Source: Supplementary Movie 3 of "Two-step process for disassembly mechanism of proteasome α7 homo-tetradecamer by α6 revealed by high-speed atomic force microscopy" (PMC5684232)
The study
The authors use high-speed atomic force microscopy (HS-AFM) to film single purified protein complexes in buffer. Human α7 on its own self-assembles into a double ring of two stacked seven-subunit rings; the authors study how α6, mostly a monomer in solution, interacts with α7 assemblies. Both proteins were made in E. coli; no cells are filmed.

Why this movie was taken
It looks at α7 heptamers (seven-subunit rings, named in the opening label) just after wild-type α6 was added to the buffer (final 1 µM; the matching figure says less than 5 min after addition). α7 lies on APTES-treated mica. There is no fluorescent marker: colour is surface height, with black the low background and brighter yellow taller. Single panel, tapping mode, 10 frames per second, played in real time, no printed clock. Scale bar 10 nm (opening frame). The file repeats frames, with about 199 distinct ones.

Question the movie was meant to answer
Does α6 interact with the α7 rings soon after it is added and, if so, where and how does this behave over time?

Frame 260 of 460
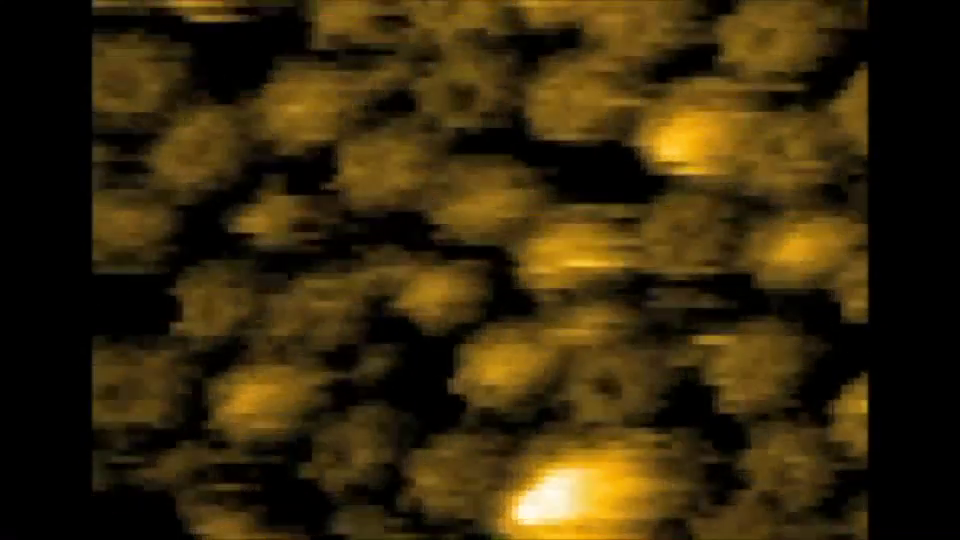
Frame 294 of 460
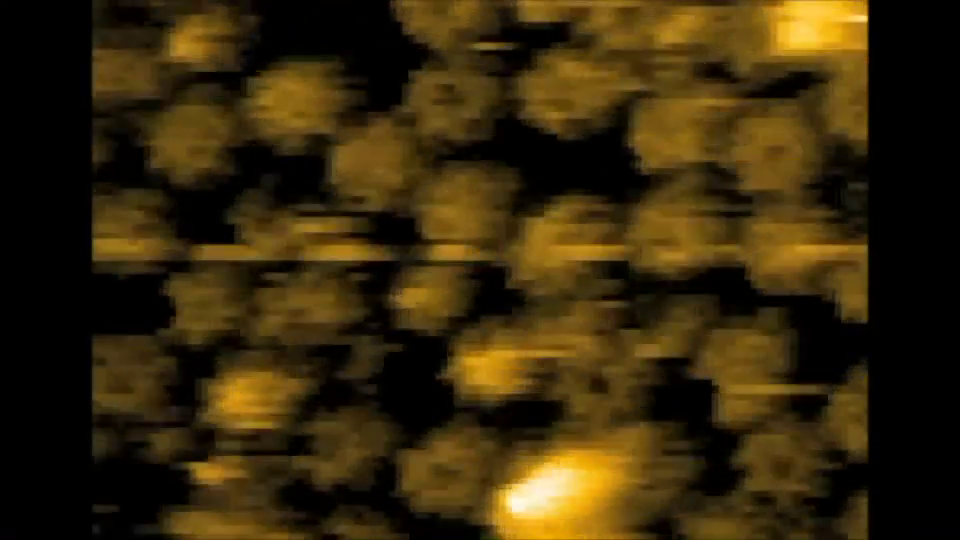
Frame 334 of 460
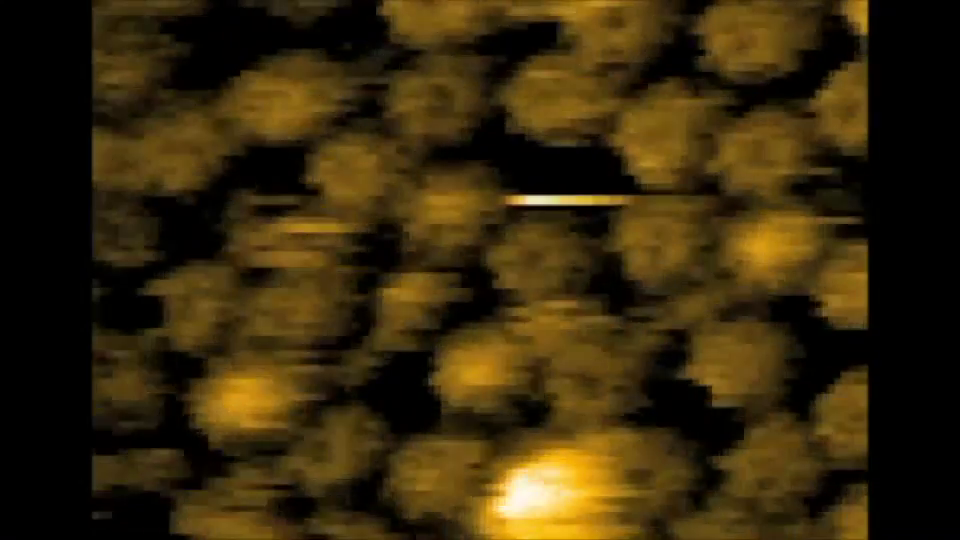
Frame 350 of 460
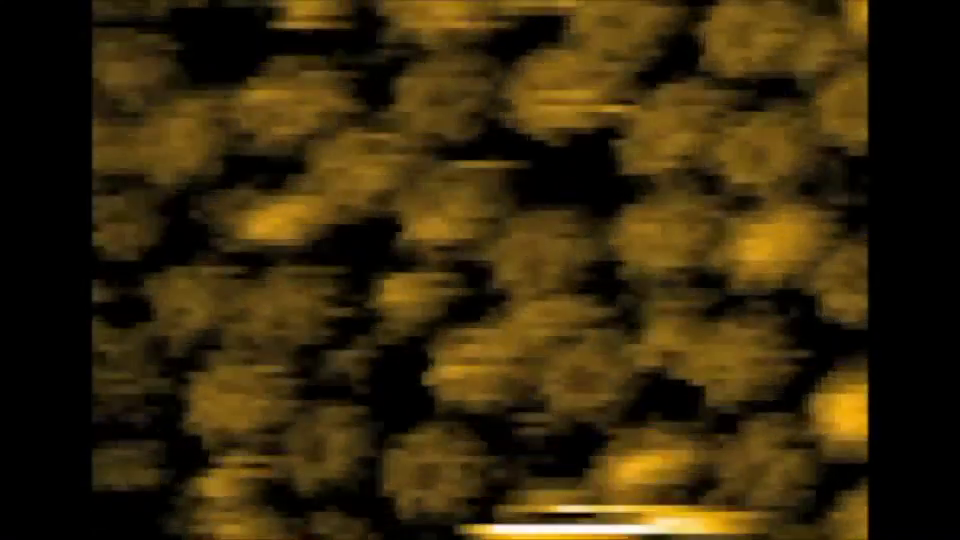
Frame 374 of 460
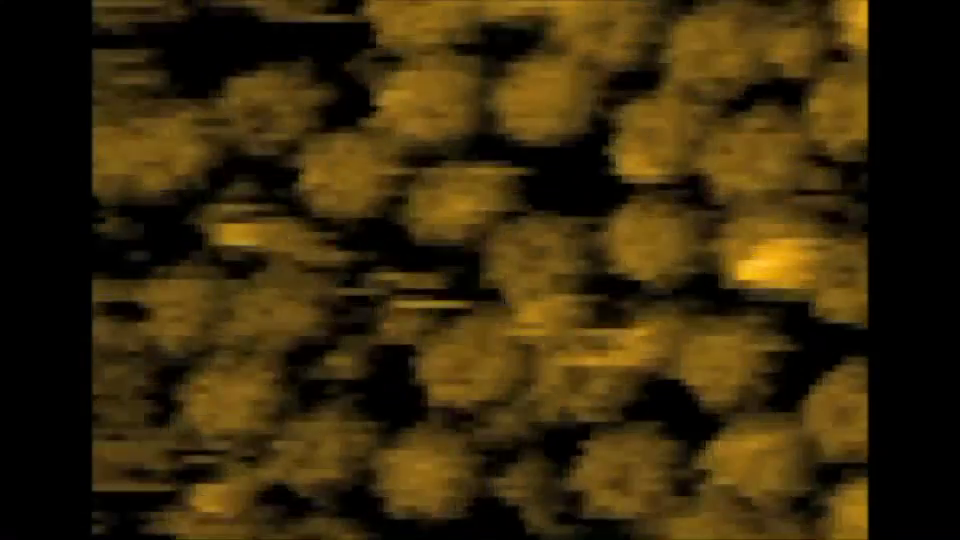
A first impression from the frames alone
A lower, pore-filled state lasting seconds, then a clean return to an open pore. Seen: these rings stand slightly higher than plain rings with the depression hidden, but lower than capped rings, for about 2-6.5 s, and then show the pore again. On the ring below the upper-right cap, this state follows a tall cap. Known from later work cited in my summary: α6 is reported to end up in the central pore of a single α7 ring. Inference: this may be a seated or partly inserted intermediate between face docking and pore insertion, and it is still reversible soon after α6 addition.

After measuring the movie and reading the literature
A middle, pore-hidden height level on α7 rings
Soon after α6 is added, 8 of 9 α7 rings measured held, for at least a second, a middle height with the pore hidden, between the open pore and a tall cap, but what fills the pore is not identified.

The reader said some α7 rings show a lower, pore-hidden state for seconds and then a clean open pore again. All 3 named rings do this. What could not be tested comes first: there is no 10 fps movie of α7 without α6, so nothing shows that the filler is α6.

I tracked rings through 198 distinct frames and measured brightness, which stands for height, over each pore. Away from transitions, 1483 values from nine rings form three peaks, open, middle and tall, with valleys between. A pooled fit on seven rings also prefers three levels, at 155, 253 and 355. Ring by ring the case is weaker: three levels clearly win in two rings, tie in two, and lose to two levels in five, partly because several rings hardly visit one of the levels. Eight of nine rings hold the middle level for at least a second; four of nine such visits with clear flanks run open, middle, open.

A changing tip would shift many rings at once, and at isolated steps it did not. Simulated scan-line flicker is about six times rougher than the real middle state. Changes that coincide between rings occur no more often than chance (p=0.38), so I drop any hand-off between neighbours.

How the levels connect is informative but not decisive. Among runs of at least 0.5 s, tall caps leave to the middle level six times and to open once. Open rings go to middle seven times and to tall four times, and middle goes back to open seven times. So the middle level lies on the way off for long caps, yet it is not a required step on the way in.

My best guess is α6 sitting lower in the pore, about 37%. One α6 against two is almost as good: the middle is about 0.4 of the full step, long caps come off in two steps, and α6 has a minor dimer form. A change in the ring's own pore is also open.

Two other movies give partial repeats: 2 of 12 rings traced in Movie 4, and one noisy ring in Movie 2.

The paper scores bound or unbound by eye. Its Fig 2c arrows the upper-left ring's middle run as bound, but not other middle-state rings. Later papers place α6 in the pore without a third height.

The next test is calibrated height data with α7 alone and at several α6 concentrations: dimers should change the tall-to-middle ratio with concentration.

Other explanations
1. One α6 (middle) versus two α6 or a dimer (tall), about 30%. For: middle is about 0.4 of the tall step; long caps come off in two steps (6 of 7); α6 has a minor dimer form. Against: four sustained caps went from open to tall with no sustained middle run, which needs a ready-made dimer; native MS shows 1:7; the paper assigns 2.5 nm to one monomer. The equal tall height after open and after middle does not count against a tall state that is always two subunits.
2. A change in the ring itself (pore closing, tilt, flip), about 15%. For: lobed-disk look; in UL and UC the gain reaches the rim (+40 to +60). Against: middle goes to tall 9 times, while the paper saw no α6 on the closed face; this argues against a flip, not against pore closing.
3. Another filler (impurity, α7 fragment) or tip-driven lowering, about 12%. For: LB and B2 drop together at 340-342. Against: such coincidences overall are at chance level (p=0.38).
4. Tip change, tilt or flicker, about 5%. Flicker much faster than a scan line is not excluded.

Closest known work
Nearest opened: PMC5684232 (source). Same: reversible α6 binding at the open pore, then tighter. Left as new: a third, middle height level and its transitions.
- PMC6539845 (opened by passages): α6 in the central pore, 1:7; minor α6 dimers. No height levels or kinetics.
- PMC8123668 (opened by passages): cryo-EM of the α7 double ring; restates the two-step model.
- PMC4677347 (opened by passages): 1:7 octamer by MS; α6 position uncertain.
- PMC9418332 (abstract only): HS-AFM intermediate in perforin-2 rings, another system.

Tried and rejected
- Hand-off of α6 between rings, or shared tip events: 11 coincidences against 9.9 by chance, p=0.38; dropped.
- Extra α6 on top of a seated one making a taller cap: tall after middle is 358 (n=9), after open 372 (n=18), difference -13, 95% interval -26 to +2. No added height; for short caps alone it is lower (350 against 379, n=5 and 13, p=0.014), which I cannot explain.
- My first claim that the middle is simply a parallel state: narrowed, since 6 of 7 sustained exits from tall go to middle.
- Line flicker and a field-wide tip change at isolated steps.
- The upper-right cap was left out because its whole rim is raised (343).

